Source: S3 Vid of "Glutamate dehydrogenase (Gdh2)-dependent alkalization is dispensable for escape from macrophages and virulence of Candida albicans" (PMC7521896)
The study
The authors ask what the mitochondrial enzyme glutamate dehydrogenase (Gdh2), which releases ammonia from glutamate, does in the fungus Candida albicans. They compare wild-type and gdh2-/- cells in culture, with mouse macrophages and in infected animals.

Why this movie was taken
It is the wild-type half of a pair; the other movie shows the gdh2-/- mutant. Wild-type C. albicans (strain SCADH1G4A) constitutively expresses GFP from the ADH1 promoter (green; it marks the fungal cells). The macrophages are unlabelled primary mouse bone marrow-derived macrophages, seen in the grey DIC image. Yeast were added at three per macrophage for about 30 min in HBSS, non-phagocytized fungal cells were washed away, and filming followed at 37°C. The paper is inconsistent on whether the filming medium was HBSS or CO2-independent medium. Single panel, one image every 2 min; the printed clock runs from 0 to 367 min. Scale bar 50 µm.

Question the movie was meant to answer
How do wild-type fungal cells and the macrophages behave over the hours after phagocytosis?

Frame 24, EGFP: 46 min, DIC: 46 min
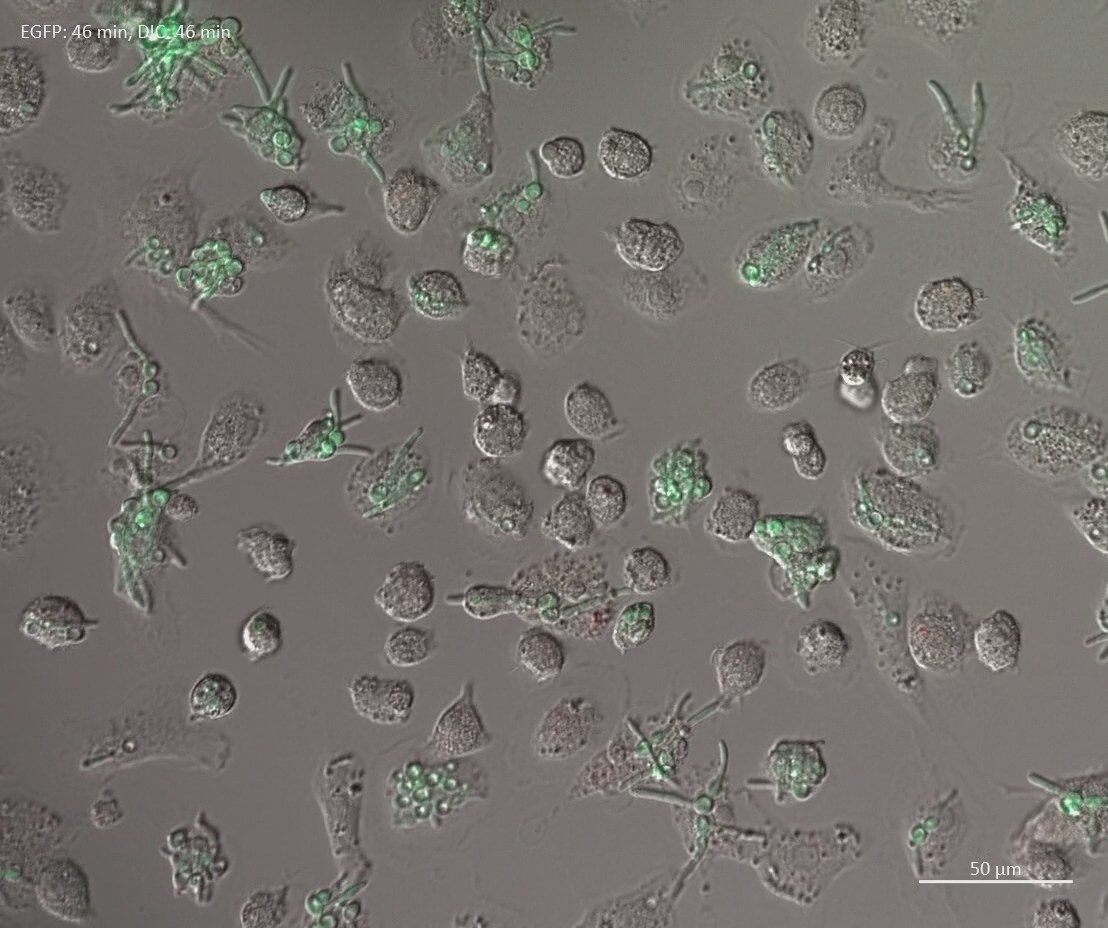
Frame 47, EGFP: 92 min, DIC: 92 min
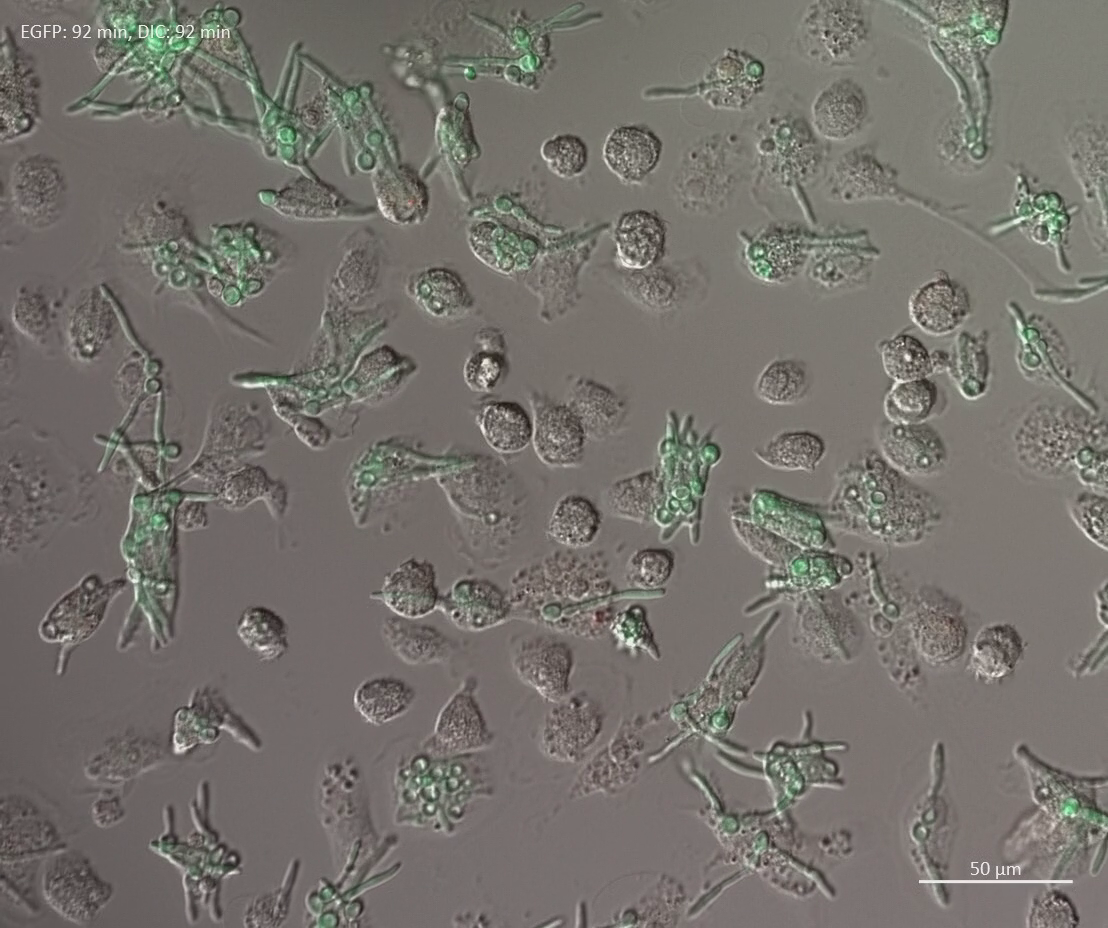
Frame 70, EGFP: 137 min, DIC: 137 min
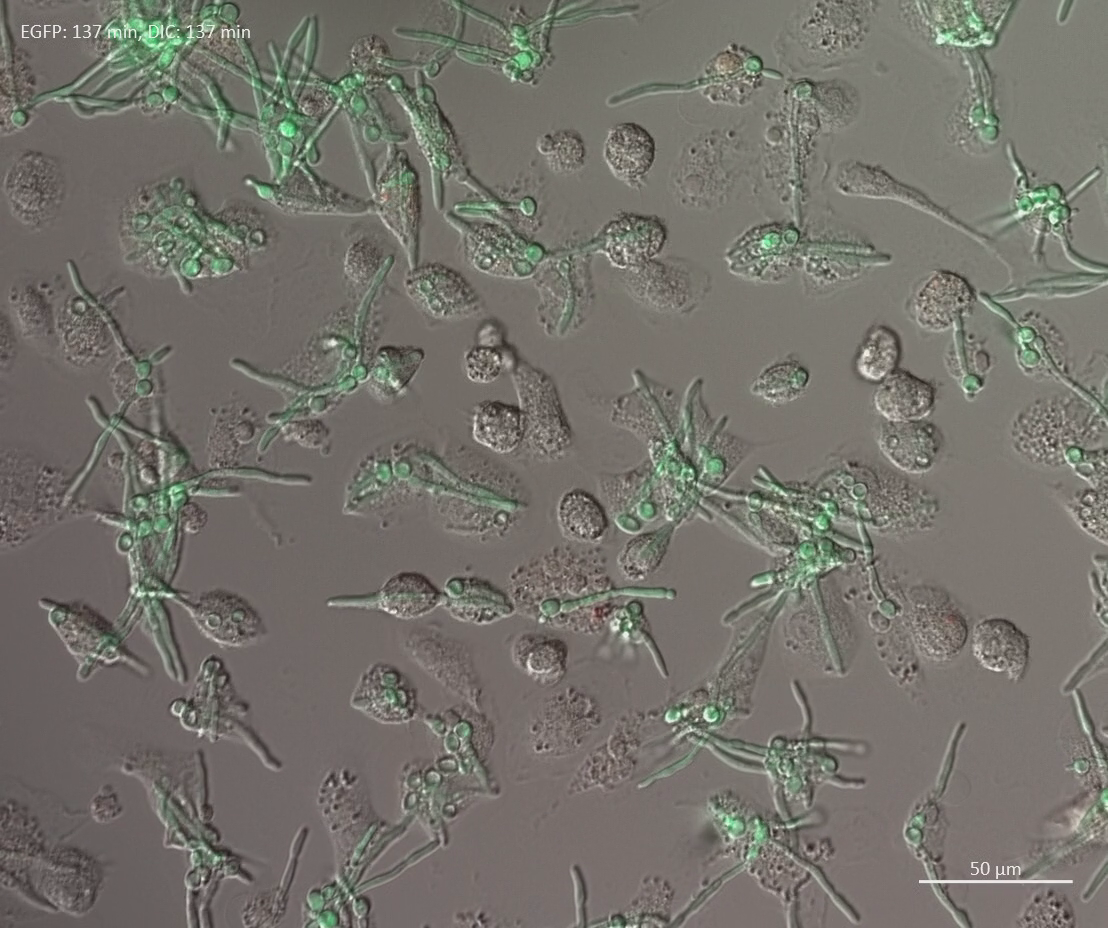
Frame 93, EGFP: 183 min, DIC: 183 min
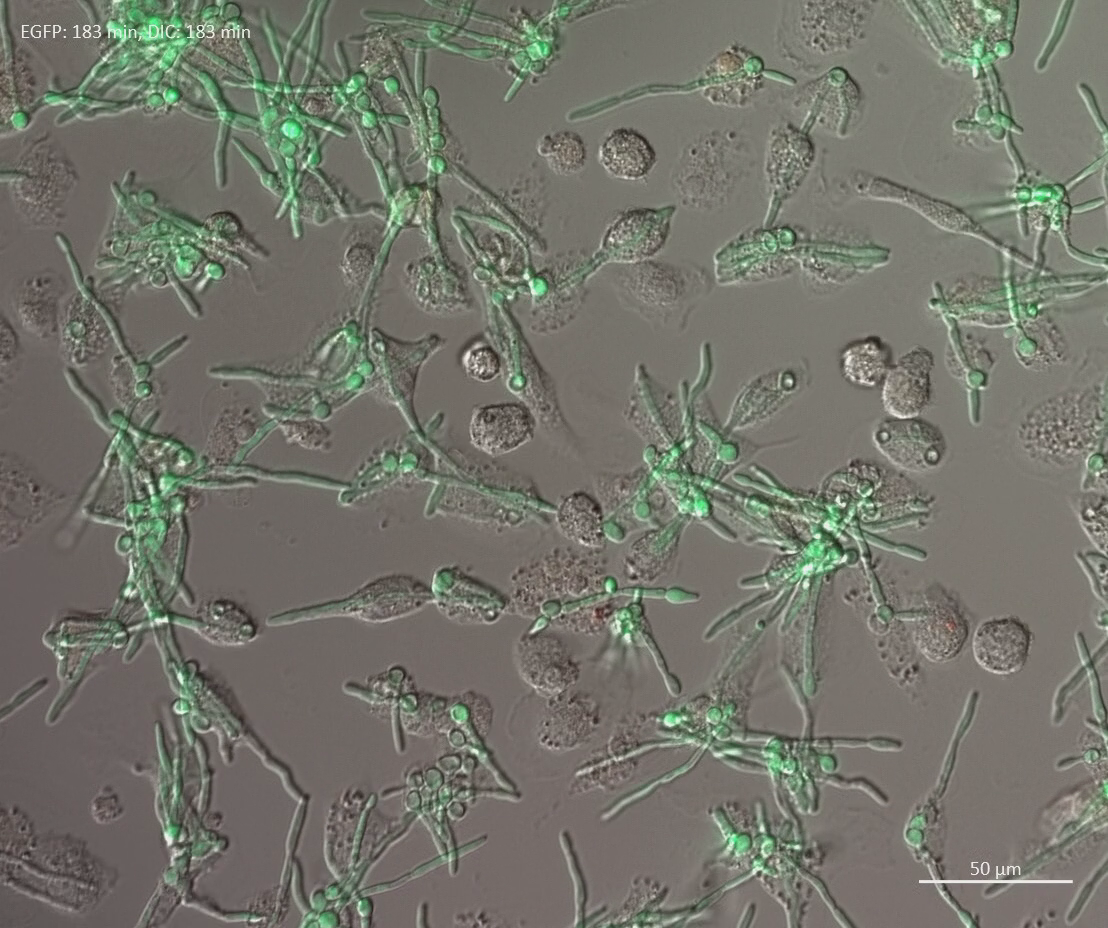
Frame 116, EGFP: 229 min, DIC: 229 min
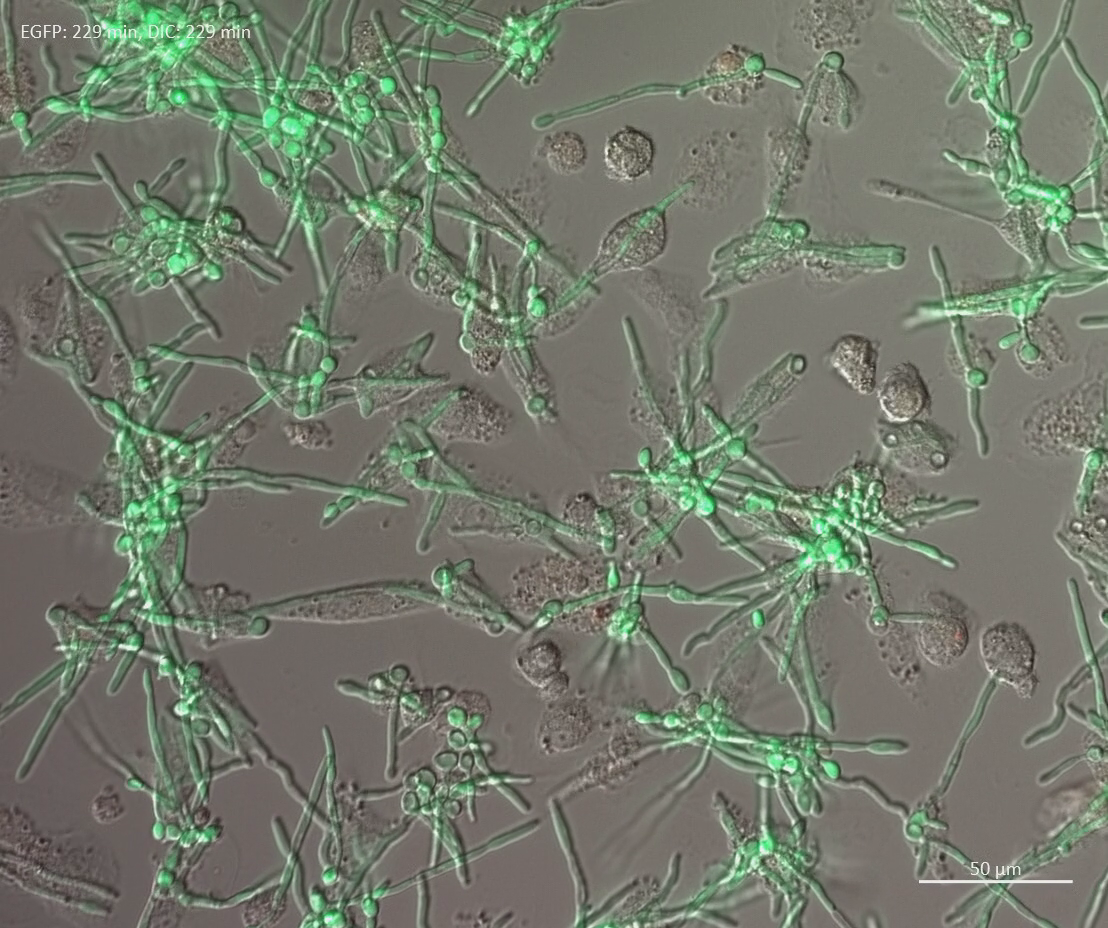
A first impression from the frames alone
One macrophage becomes a hub where hyphae from two infections meet and a compact GFP-rich ball builds up. A filament from the upper cluster reaches this macrophage by frames 24-27. Hyphae appear within or over it by frames 68-74, and a hypha from the lower small cluster grows or is drawn to it by about frame 89. From frame 100 it fills with GFP, and by frames 136-184 it is a dense, rounded ball with many round profiles instead of the straight filaments seen around it. The round profiles could be hyphae coiled or folded inside a surviving membrane, hyphae seen end-on as they grow upward, or lateral yeast budding in the dead host. Folding of hyphae by macrophages is known from other work, but that this is folding is only inference.

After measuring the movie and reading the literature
One immune cell takes a neighbour's fungal filament
In one filmed case, a mouse immune cell with no visible fungus took in the tip of a filament from its neighbour, the filament's mother yeast then slid over to that cell, and the spot later became a packed, glowing ball of fungus.

What cannot be tested comes first: there is no membrane or actin label and no depth, so enclosure, force and folding stay inference, and I did not count bystanders touched without capture. Everything below is one macrophage, with one similar capture in the mutant movie.

At the start the reddish-granuled macrophage shows no fungus. By frame 26 a germ tube from the remnant of an infected neighbour touches it, and by 30-35 the tip is inside. For some 25 minutes the tube's mother yeast hardly moves. Then, between frames 47 and 53, it travels about 15 µm to the macrophage's edge while the yeast beside it goes the other way. The tip leaves the far side, with mother-to-tip distance changing only from about 93 to 98 px in the two frames measured. That is mostly sliding; the small gain fits growth. The macrophage pulling is the likeliest cause, but a shifting remnant or a straightening bent filament is not excluded.

From about frame 82 the cell rounds up, the protruding end briefly shortens, and sharp straight or curved lines cross it. A filament from the lower cluster arrives at frame 83-85, growing at 0.4-0.5 µm/min and already aimed there by frame 56, so attraction is not needed.

Green signal jumps at frames 80-85, not 100, and is 2.3-3.1 times the surrounding ring at frames 85-116. The ratio then dips to about 1.5, recovers to about 2 and ends at 1.6, so overlap contributes much to the late ball. DIC texture in the ball changes faster than 93% of the field in frames 84-145, but a dense hyphal cluster scored nearly as high, so this supports a live host without proving it. The most persistent round body appears by eye to be the captured mother. The others, and the final shape, are unreadable.

In gdh2-/- cells one bystander takes a germ tube tip-first and ends with the mother yeast at its edge; another fills with entering filaments. Neither forms a compact ball, which therefore remains a single case.

The passages read and Fig 5 do not report the event. Bain 2012 already describes one hypha engulfed by a second and third live macrophage, and folding and swelling of hyphae are published. What is left is the movement of the mother cell itself: a new case of a known kind. A labelled z-stack and a count of captures per contact would decide it.

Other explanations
(a) Hyphae crossing an empty remnant or seen end-on. Against until about frame 150: moving texture, rounded border, captured yeast moving with the cell; weakened by the clusterR value. 0.15 before 150; 0.5 for the extra density after 155.
(b) Movement not powered by this macrophage: the remnant contracts or pushes, or a bent filament straightens. The neighbouring yeast's opposite motion and a curved structure at the cell's lower edge at frame 47 keep this open. Growth alone does not fit 15 µm in 12 min at near-constant length. 0.25.
(c) Hyphae attracted to this host. Not needed: the lower filament was aimed at it by frame 56. Not tested against chance. 0.1.
(d) Yeast budding, or swollen hyphal compartments (PMC11482207). The main round profile traces by eye to the captured mother; later ones could be either. 0.2.
(e) Overlap and display. GFP rises everywhere; ROI/ring falls to about 1.5 at 124-130 and 1.6 at the end. A real local excess remains at frames 85-116, but overlap is a large part of the late ball. 0.4 for the late ball.

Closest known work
PMC3430864 (Bain 2012; text read in full; its videos not watched): nearest. In J774.1 cells a yeast was engulfed leaving its hypha exposed; the hypha was engulfed by a second macrophage, which stretched and stayed active, and the tip was later taken by a third. Same: one filament shared by successive live macrophages. Left as new: the mother yeast itself moves from a spent host to the bystander, in primary BMDM, followed by a packed ball; one event.
PMC8053999 (hyphal folding, 2021; passages and abstract): macrophages fold hyphae through Dectin-1, β2-integrin and actin-myosin. May explain the bent bundle; the passages I read did not describe drawing from a neighbour.
PMC11482207 (hyphal swelling in the phagosome, 2024; passages): bulbous compartments, another source of round profiles.
Abstracts only: PMC5897098 (frustrated phagosomes with an actin cuff), PMC10581180 (Cx43 and folding), PMC1976318 (Cryptococcus lateral transfer), PMC6746390 (conidia shuttling).

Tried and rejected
Attraction of the lower filament: not needed. Empty remnant: made unlikely to about frame 150, but the activity measure is weaker than I first stated because a hyphal cluster scores nearly as high. Start of filling at frame 100: rejected, 80-85. Steady two- to threefold excess over the ring, in my first version: withdrawn, it dips to about 1.5. "More than two infections": withdrawn, only two sources traced. Final coil geometry from green excess: unreadable (compression blocks, overlay). First drift script ran out of memory, rerun; drift over 5 frames at most about 4 px. No angle statistics: one host, too few filaments.

